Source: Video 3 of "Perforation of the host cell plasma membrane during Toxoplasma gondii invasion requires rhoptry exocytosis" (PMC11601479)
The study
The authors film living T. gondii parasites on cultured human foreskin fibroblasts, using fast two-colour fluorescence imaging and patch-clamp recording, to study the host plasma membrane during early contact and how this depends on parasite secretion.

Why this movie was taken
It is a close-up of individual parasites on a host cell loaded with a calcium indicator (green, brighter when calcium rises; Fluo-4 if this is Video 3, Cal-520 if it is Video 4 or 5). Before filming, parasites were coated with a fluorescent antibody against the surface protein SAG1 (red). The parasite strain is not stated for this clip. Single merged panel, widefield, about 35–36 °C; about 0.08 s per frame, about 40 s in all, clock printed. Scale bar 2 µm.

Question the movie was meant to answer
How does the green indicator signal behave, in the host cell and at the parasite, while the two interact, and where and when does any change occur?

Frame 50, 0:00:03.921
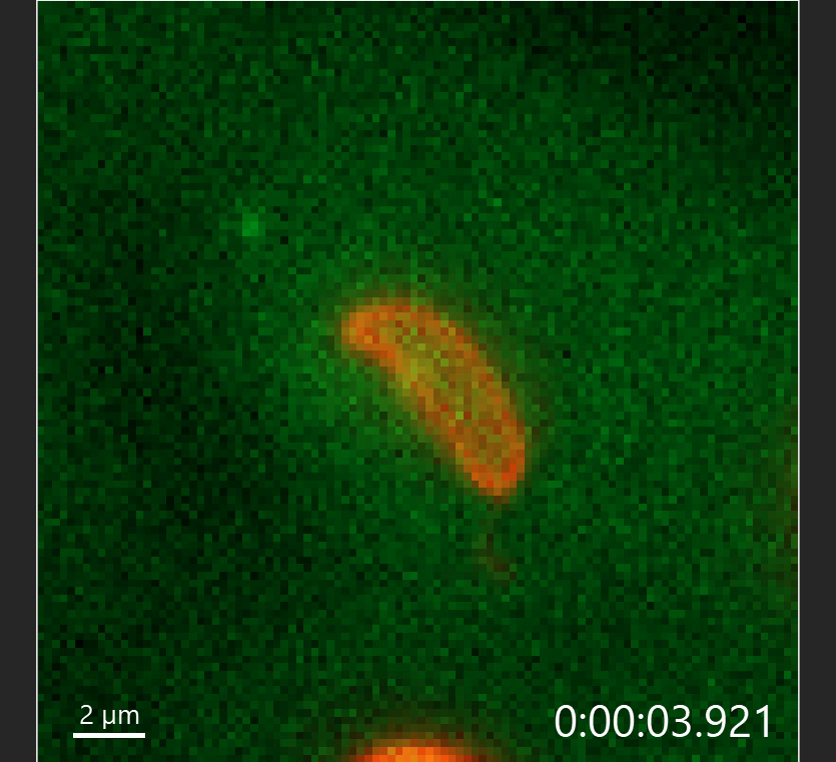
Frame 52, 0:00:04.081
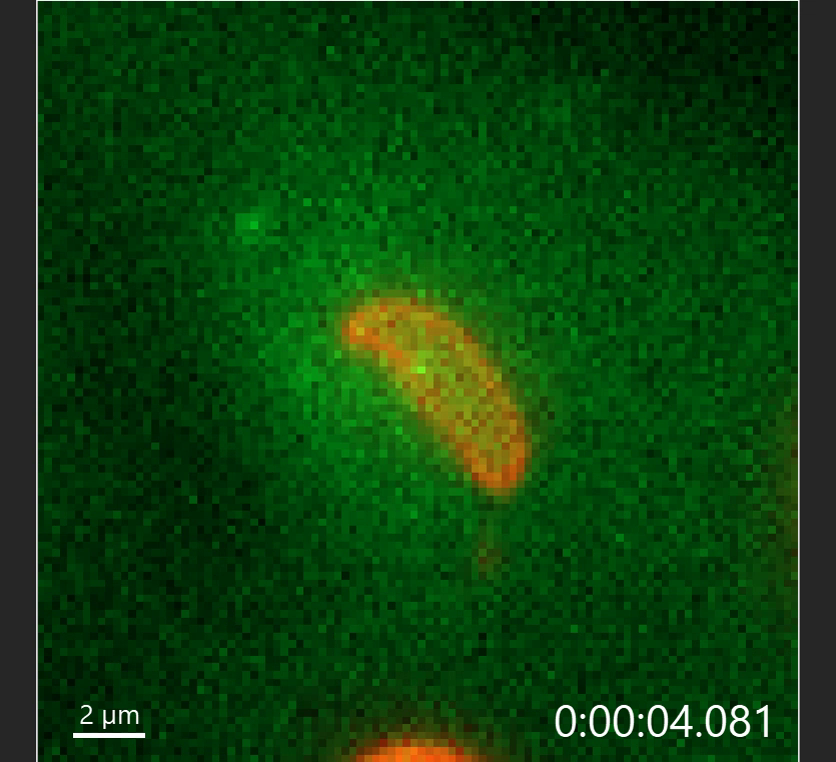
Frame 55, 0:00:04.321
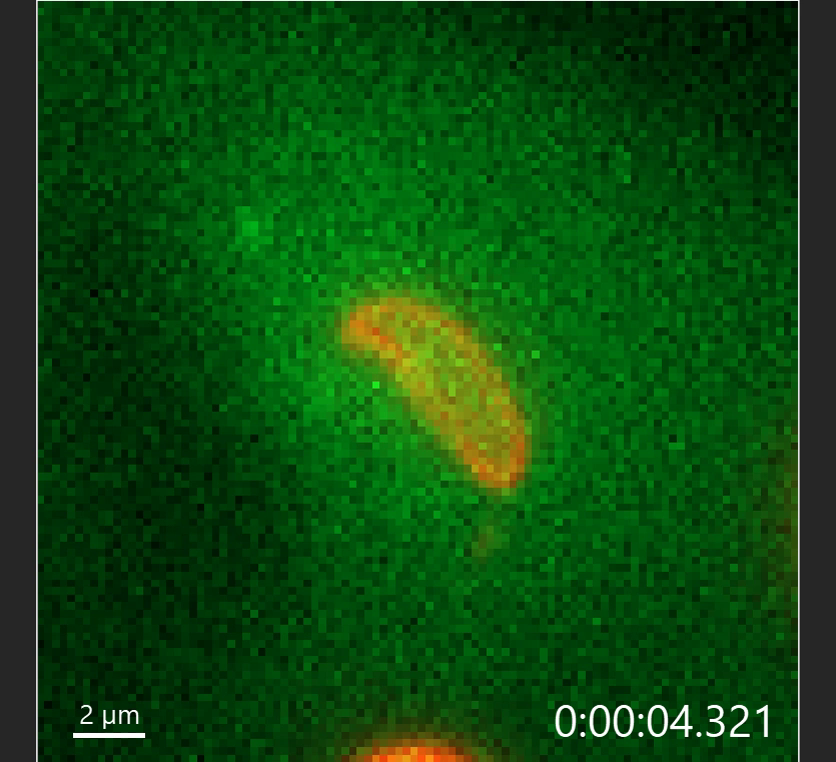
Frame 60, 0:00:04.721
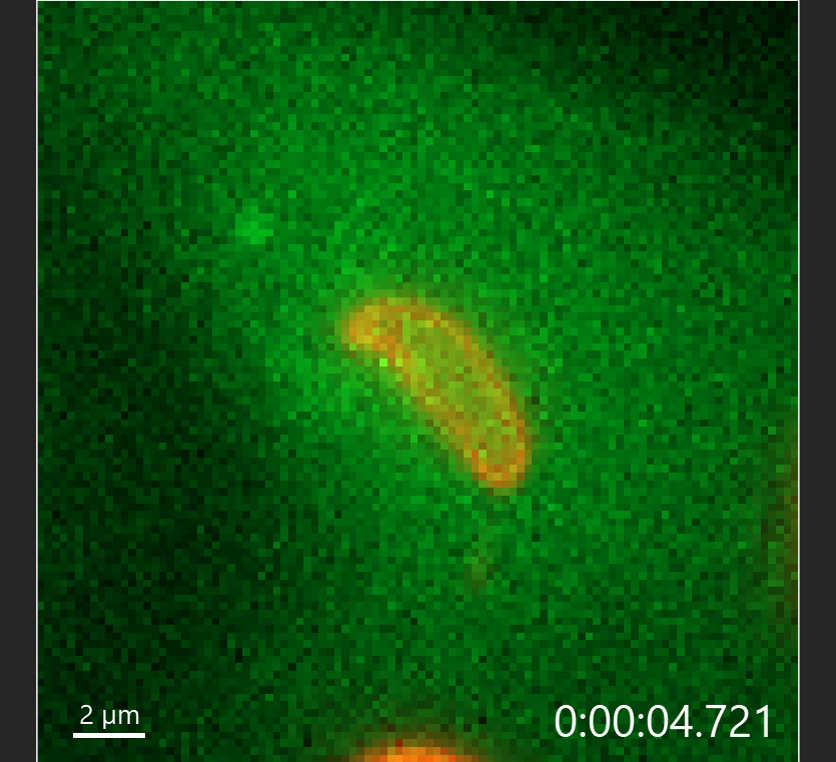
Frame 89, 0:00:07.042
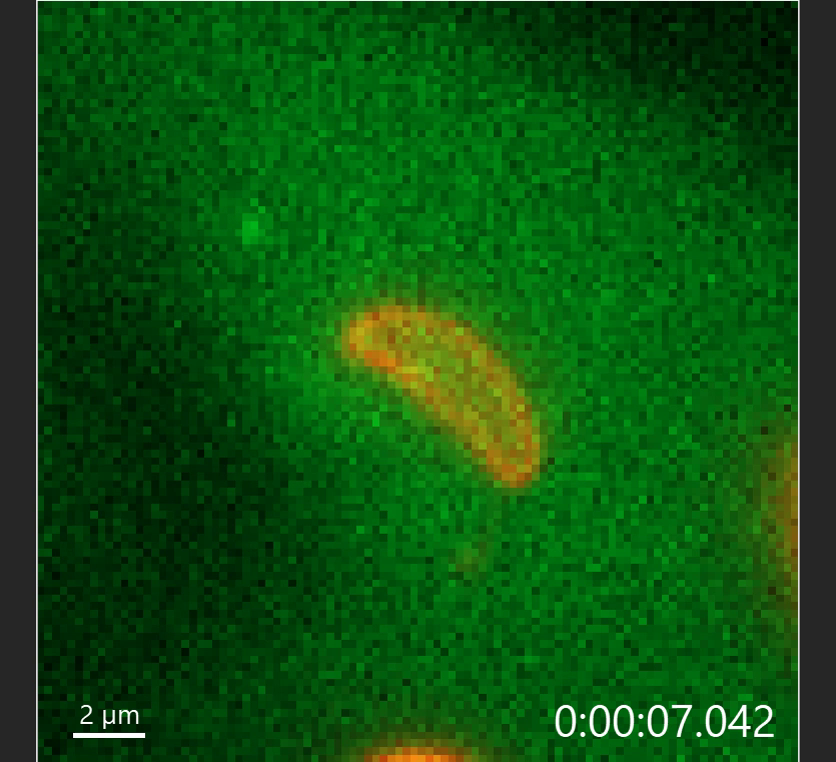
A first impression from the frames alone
One strong, cell-wide host calcium transient starts at the parasite contact but is not followed by entry. Seen: the host indicator is flat at 3.68 s. By 3.92 s there is a halo beside the leading end. It fills nearly all the visible cell by 4.7 s, peaks at about 5.4-5.9 s, and is near baseline by about 12-13 s. SAG1 then encloses the whole parasite without constriction to 39.8 s, and the parasite glides, rolls and rears. Inference: the parasite triggered a large host response that did not commit it to invasion. A brief membrane breach that resealed would fit, as would host store release set off by contact or secretion. The strain is not stated for this clip, so a secretion mutant or an ordinary abortive attempt are both possible.

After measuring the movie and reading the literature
Large host calcium pulse without parasite entry
In one film, a Toxoplasma parasite sets off a large calcium pulse in its host cell, starting near its front end, and does not enter within 40 seconds; the authors already report and measure this kind of event.

The first reader saw the event correctly, and the authors already report it. It is one pulse from one parasite in one film. What caused it was not tested here: that would need calcium-free medium, emptied stores or patch clamp for this kind of pulse, and I found none in the passages read.

The host calcium dye is steady for 3.8 s while the parasite glides. At 3.92 s brightness rises around its leading end, centred about 1 µm from the tip, and spreads outward; half-rise moves from 4.00 s beside the tip to 4.48 s at lower right. Host regions reach about twice baseline at 5.0-5.7 s and are nearly back by 11 s. No frames repeat, and the red channel changes by only 3% during the rise, so this is not a lamp or bleed-through effect.

The parasite does not enter within 40 s. Its surface coat shows no ring or stripped front when in focus; its front is often out of focus between 19 and 36 s, but the full coated body returns. All 4 other movies show entry, with smaller and shorter pulses under one measurement: whole-view rise 0.08-0.17 against 0.63, half-width 0.6-1.6 s against 3.9 s. Two of these use another dye and display scaling is unknown, so the comparison is rough.

The clip is Supp. Video 2 by elimination: media-5 carries the frames of Supp. Fig. 8 and is Video 3, and media-3 fits Video 1. The Video 2 legend says an NdP1-depleted parasite induces an aberrant transient and fails to invade. My trace agrees with Supp. Fig. 7F in shape, but not exactly: none of 238 regions gave both its start and peak, and my rise is at least 0.2 s later. The strain is therefore known from the legend and file order, not from pixels.

The authors give size, frequency (29 of 1168 NdP1-depleted against 1 of 983 controls had a transient without invasion) and possible causes: late pore closure or less blockage. The journal version repeats this, and a companion paper separates breach from entry in RON2-depleted parasites. The reader's breach reading is the authors' reading too. Host store release could still add to the pulse; that is a gap, not a finding. Nothing new remains.

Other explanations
1. Host store release set off by contact or secretion, without perforation. For: large, lasts about 4 s, fills the visible cell. Against: point onset near the tip, though a contact-triggered release would also start there; invasion-associated pulses scale with external calcium and vanish without it, but aberrant ones were not tested. About 0.15 alone, 0.35 as amplifier.
2. Spontaneous fibroblast transient. Against: centre about 1 µm from the tip; +transient/-invasion counts are 29 of 1168 NdP1-depleted versus 1 of 983 controls. With one event, coincidence is not excluded. About 0.03.
3. Wild-type abortive attempt. It does occur: 3 of 1054 RH parasites. Against: legend and file order. About 0.05.
4. Illumination, focus or bleed-through. Against: red changes only -3% and host red stays under 1; distance-ordered onset. Under 0.02.
5. Entry after the film ends. Not excluded by pixels; the legend says it fails. About 0.05.

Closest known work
Nearest: PMC11601479 (source, opened): same event, film and measurement. Left as new: nothing beyond my front-timing numbers for one event.
PMC12549874 (published version, passages opened): same result as Fig. EV4 and Movie EV2; radial spread from the tip already shown for an invading parasite (Fig. EV3C-F).
PMC12549902 (companion, passages opened): RON2-depleted parasites make conductance transients without invading. Same separation of breach and entry; different mutant and method.
PMC3406079 (abstract only): rhoptry proteins injected into cells not productively invaded; calcium not mentioned there.

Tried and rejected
Numbering as Supp. Video 3: rejected, media-5 is Video 3. Duplicate frames: none. Bleed-through or lamp change: rejected by red measurement. Missed constriction: not seen in red-only frames, while 4 of 4 invading movies show it. Exact match to Supp. Fig. 7F: tried over 238 regions and not obtained; only the general shape fits. Green patch inside the parasite in frames 48-49: within the SAG1 outline, where one already existed, not taken as onset. Front growth as a test of influx versus store wave: too dependent on threshold and frame edge to decide.

